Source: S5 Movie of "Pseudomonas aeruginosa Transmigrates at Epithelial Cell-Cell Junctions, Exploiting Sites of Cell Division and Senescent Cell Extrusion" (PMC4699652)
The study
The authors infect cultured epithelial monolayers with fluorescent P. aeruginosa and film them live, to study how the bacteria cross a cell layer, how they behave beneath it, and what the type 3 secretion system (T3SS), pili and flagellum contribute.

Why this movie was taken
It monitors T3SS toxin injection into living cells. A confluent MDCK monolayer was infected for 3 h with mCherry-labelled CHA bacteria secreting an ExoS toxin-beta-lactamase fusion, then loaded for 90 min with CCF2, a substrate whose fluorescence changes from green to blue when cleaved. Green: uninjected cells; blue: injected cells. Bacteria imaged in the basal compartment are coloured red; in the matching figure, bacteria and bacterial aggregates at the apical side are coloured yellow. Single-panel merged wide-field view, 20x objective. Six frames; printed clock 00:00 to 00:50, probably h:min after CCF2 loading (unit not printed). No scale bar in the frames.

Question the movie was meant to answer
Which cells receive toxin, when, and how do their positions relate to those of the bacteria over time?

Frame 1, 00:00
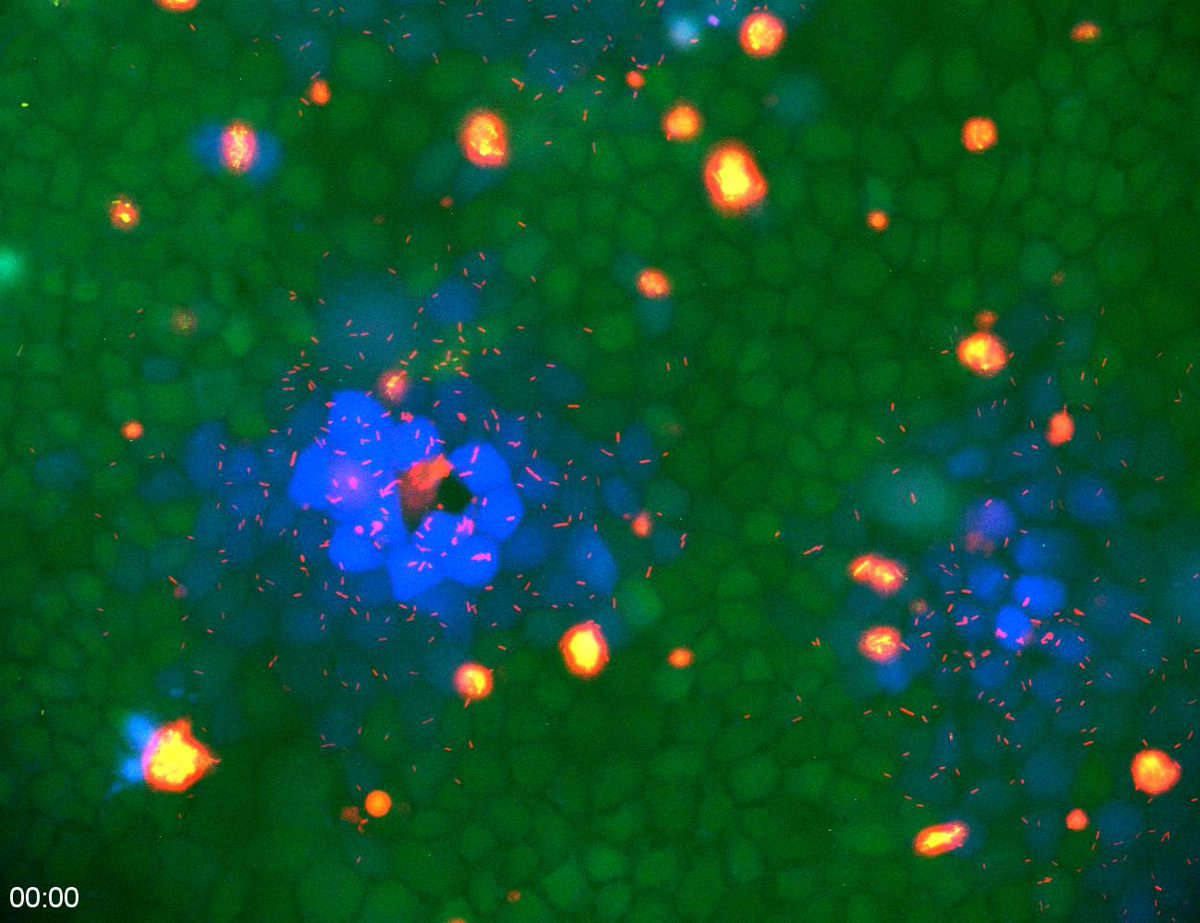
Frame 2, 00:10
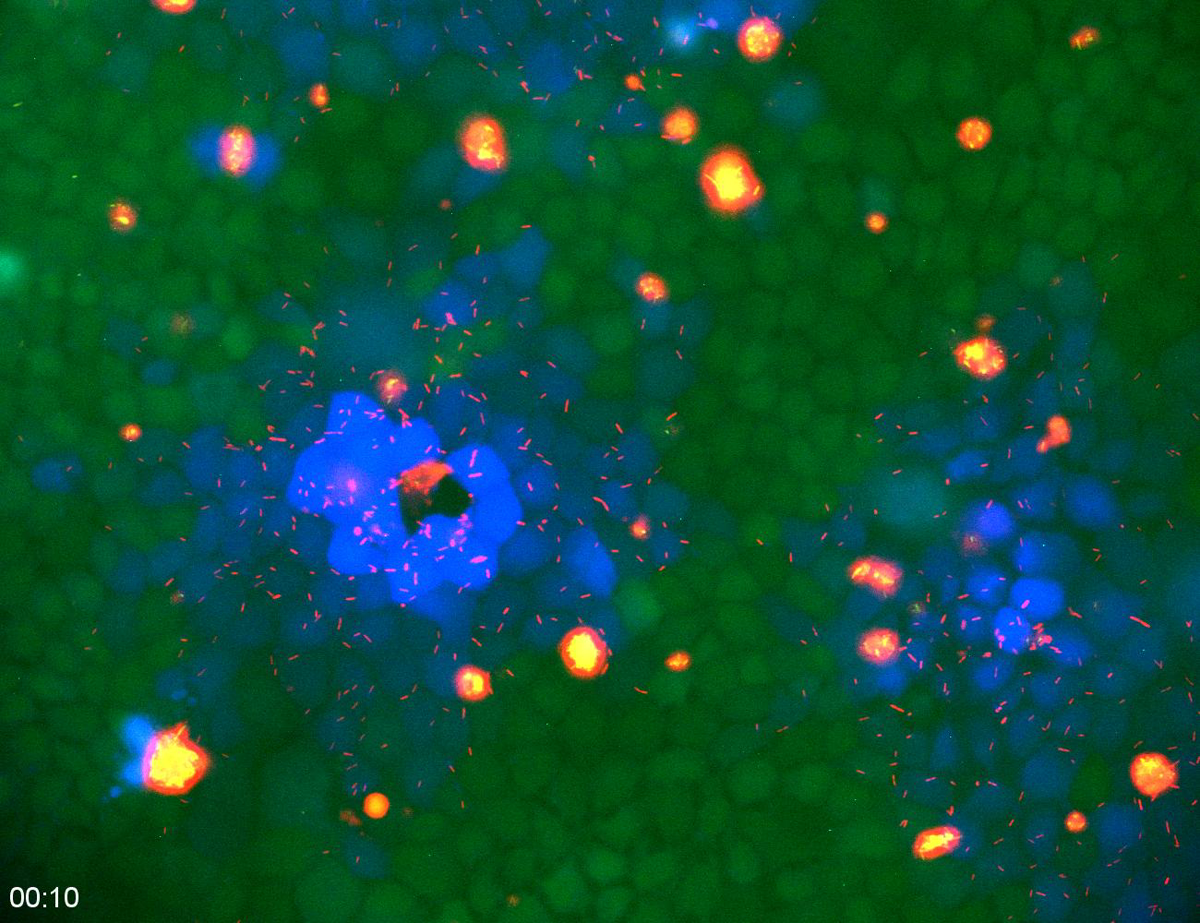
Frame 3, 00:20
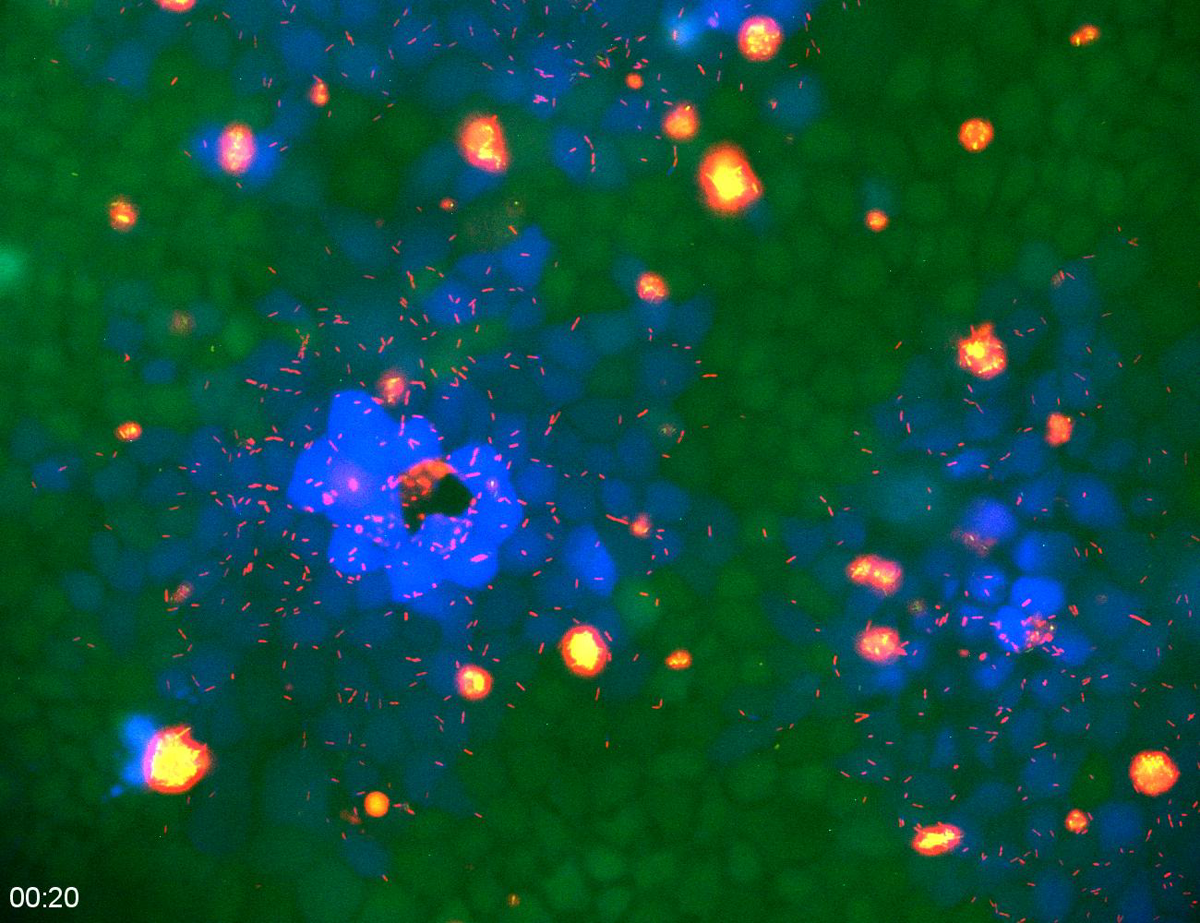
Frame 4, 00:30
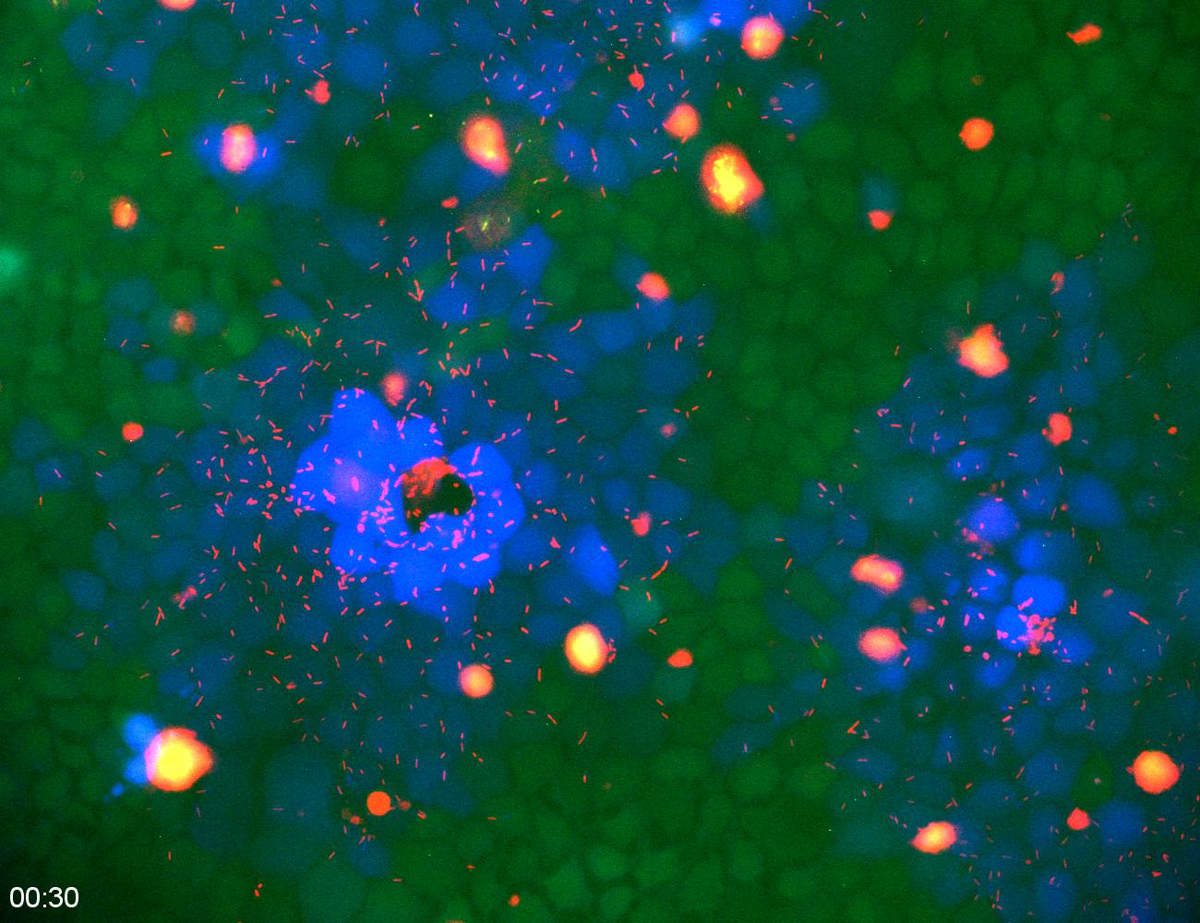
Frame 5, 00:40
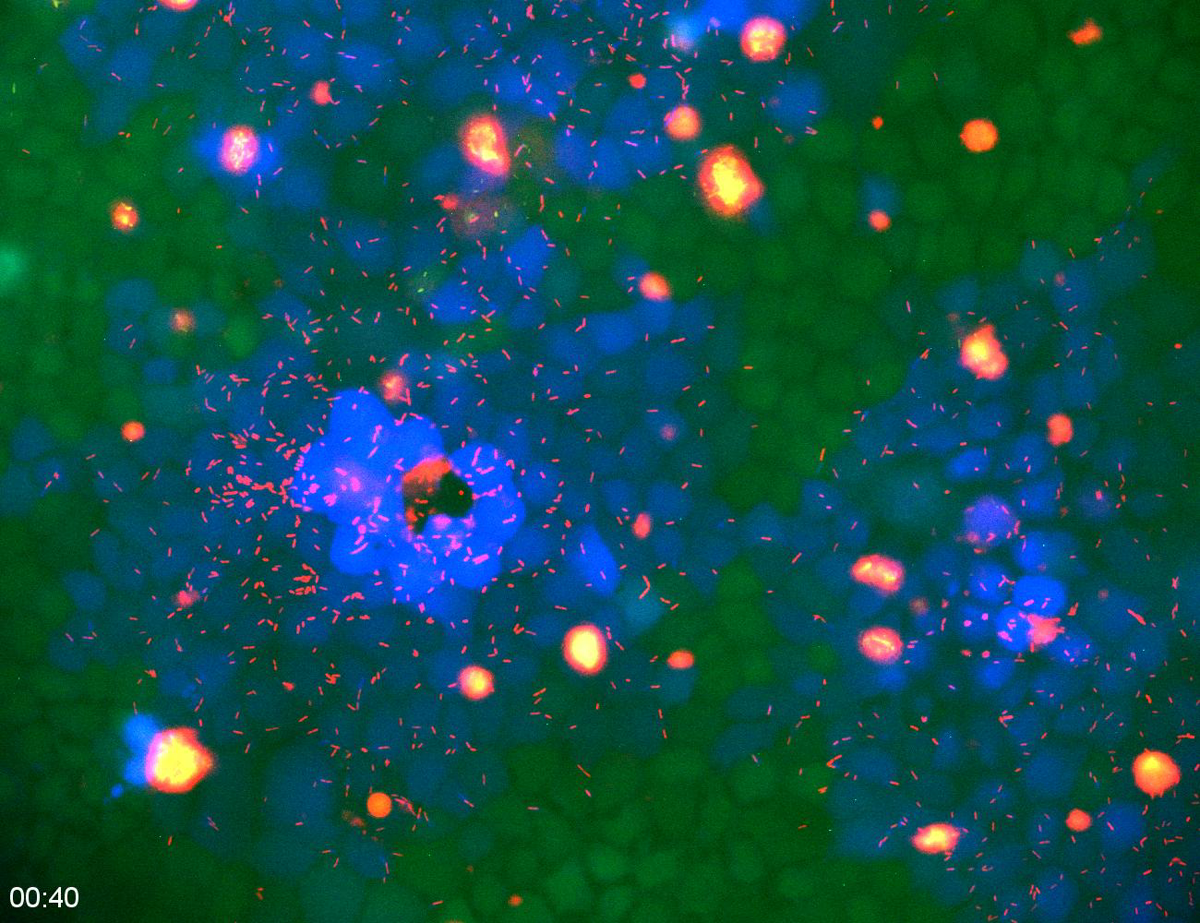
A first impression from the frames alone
Local toxin delivery beside an apical aggregate without visible basal rods. Seen, as recorded in the notes: one cell gains product steadily while its surroundings stay intact and no basal rods are visible. This departs from the main basolateral pattern. Established: aggregates often form on extruded or dead cells. Inference: bacteria may reach lateral membrane at a weak junction under the aggregate, or may inject through a locally altered apical membrane. A steady rise could also be an early small toxin dose still cutting dye.

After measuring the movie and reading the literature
Surface bacterial clump beside one lone toxin-positive cell
In a sheet of epithelial cells, one cell touching a small clump of bacteria on the sheet's surface slowly turned from green to blue, the colour change that reports toxin entry, over 50 minutes, while no bacterium was visible under it; whether the clump caused this was not tested.

Not tested, and not testable here: what lies beneath the aggregate in other planes, whether the signal needs the T3SS (no null strain with this reporter), and which membrane face is involved.

What is seen: most cells turn blue, the sign of toxin entry, where bacteria spread beneath the sheet. One cell, 1 of 97 converting positions, is an exception. At about (878,197), touching a small surface aggregate, its blue/green ratio climbs from 0.33 to 1.33 in 50 min while its neighbours go from 0.20 to 0.29. Drift, clipping and bleed-through do not explain it; cells beside two other isolated aggregates stay flat. The nearest rod is 107 px, about 38 um, away at 00:20 and about 20 um at 00:50. Elsewhere, by the time a position's ratio has risen by 0.2, the nearest rod has typically come within 13 px, with 49 px the next largest value. A neighbour starts converting weakly in the last two frames.

Does it generalise? Weakly. Two cells flanking the aggregate at (653,286) are already cyan in frame 1 with no rod nearby, and converted area far from rods is about five times denser beside aggregates (imperfect statistic). But of four aggregates free of nearby rods through 00:20, only this one clearly converts a neighbour on film, and around (679,659) and (728,181) blue rises mainly as rods arrive. One blue patch has neither rod nor aggregate.

Best reading, inferred, about even odds: local toxin delivery from this aggregate. This cell's blue steps grow until 00:40, which fits continuing delivery if the display is linear; the other four aggregate-abutting cells traced do not show this. The strongest rival is a hidden bacterium that crossed under the aggregate, since the aggregate's glare could mask it. An early passing rod or a leaky dying cell is possible, though the cell looks intact and keeps its dye.

The paper does not report this. It says blue was seen only at and around transmigration sites, that aggregates were unrelated, and that toxin does not enter the apical domain. Fig 3C appears to crop this cell out, yet contains an unoutlined blue patch matching (653,286) (landmark inference). The nearest work opened shows that apical aggregates on MDCK cells require the T3SS translocon; what is left as new is effector entry seen live in a cell touching an aggregate. The search covered open papers only. A confocal stack with a junction marker and a T3SS-null reporter strain would decide it.

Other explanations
1. Hidden basal or lateral bacterium beneath the aggregate, i.e. an ordinary early transmigration (about 27%). For: aggregate glare masks about 8 um; some bacteria could be dark, since mCherry is on a replicative plasmid; the paper reports entry at dying-cell extrusion; other aggregates' neighbours convert as rods arrive. Against: entry sites usually recruit more rods, yet none appear near this cell in 50 min; red outside the aggregate stays at background.

2. A rod passed before filming or between 10-min frames, leaving an early dose that keeps cutting dye (about 10%). For: cell already above the ring at frame 1 (0.33 vs 0.20); the authors note that the colour shift lags bacteria. Against: growing steps until 00:40 (conditional on display linearity); no rod within about 37 um in any frame to 00:30.

3. Dying, extruding or permeable cell taking up released ExoS-Bla or native beta-lactamase (about 11%). For: PMC5158079 reports aggregates on extruded apoptotic cells; the cell starts brighter green than its neighbours; blue exists without rod or aggregate at (12,271). Against: blue retained and smooth for 50 min, no rounding, shrinkage or dye loss.

4. Artefact: bleed-through, focus, saturation, drift, display scaling (about 2%). Against: cell-shaped signal; aggregate mean red changes only 167 to 191 while blue triples; flat controls; no clipping; drift under 3 px.

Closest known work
Nearest: PMC4223071 (opened; 2014). Apical aggregates on polarised MDCK need the T3SS translocon but not the effectors, with PIP3-rich protrusions; in mixed infections a few T3SS-competent bacteria per aggregate suffice. Same: T3SS contact and apical aggregates on MDCK. Left as new: a live readout of effector entry into a single cell touching an aggregate; none was shown in the passages read.

PMC5158079 (opened; 2016): aggregates form almost exclusively on extruded apoptotic cells at multicellular junctions; neighbours engulf them. No toxin delivery into neighbours in the passages read.

PMC4699652 (source, opened): injection tied to basal bacteria; aggregates treated as unrelated.

PMC10062669 (opened; 2023 review): T3SS injection placed at exposed basolateral membrane, including extrusion sites; no aggregate-adjacent injection in the passages read.

PMC9239240 (abstract only): LecB makes basolateral-like patches at the apical membrane; a possible route.

PMC3267729 (abstract only): beta-lactamase fusion assay of ExoS/ExoY translocation by flow cytometry.

PMC3813436 could not be opened.

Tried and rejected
First looked at two other aggregate-associated blue sites, (174,760) and (237,148): already blue at frame 1, more than one cell or body, rods arriving later, so not the described lone cell. Tested and rejected drift, clipping, bleed-through and global scaling. Rejected the wider claim that surface aggregates generally inject: 1 of 4 aggregates rod-free through 00:20 clearly converts a neighbour on film, and (679,659) and (728,181) rise mainly as rods arrive. Rejected accelerating blue as a general signature of aggregate-abutting cells: steady growth was seen in 1 of 5 traced. The area comparison is kept only as supporting: pixels are not independent and (12,271) has neither rod nor aggregate.

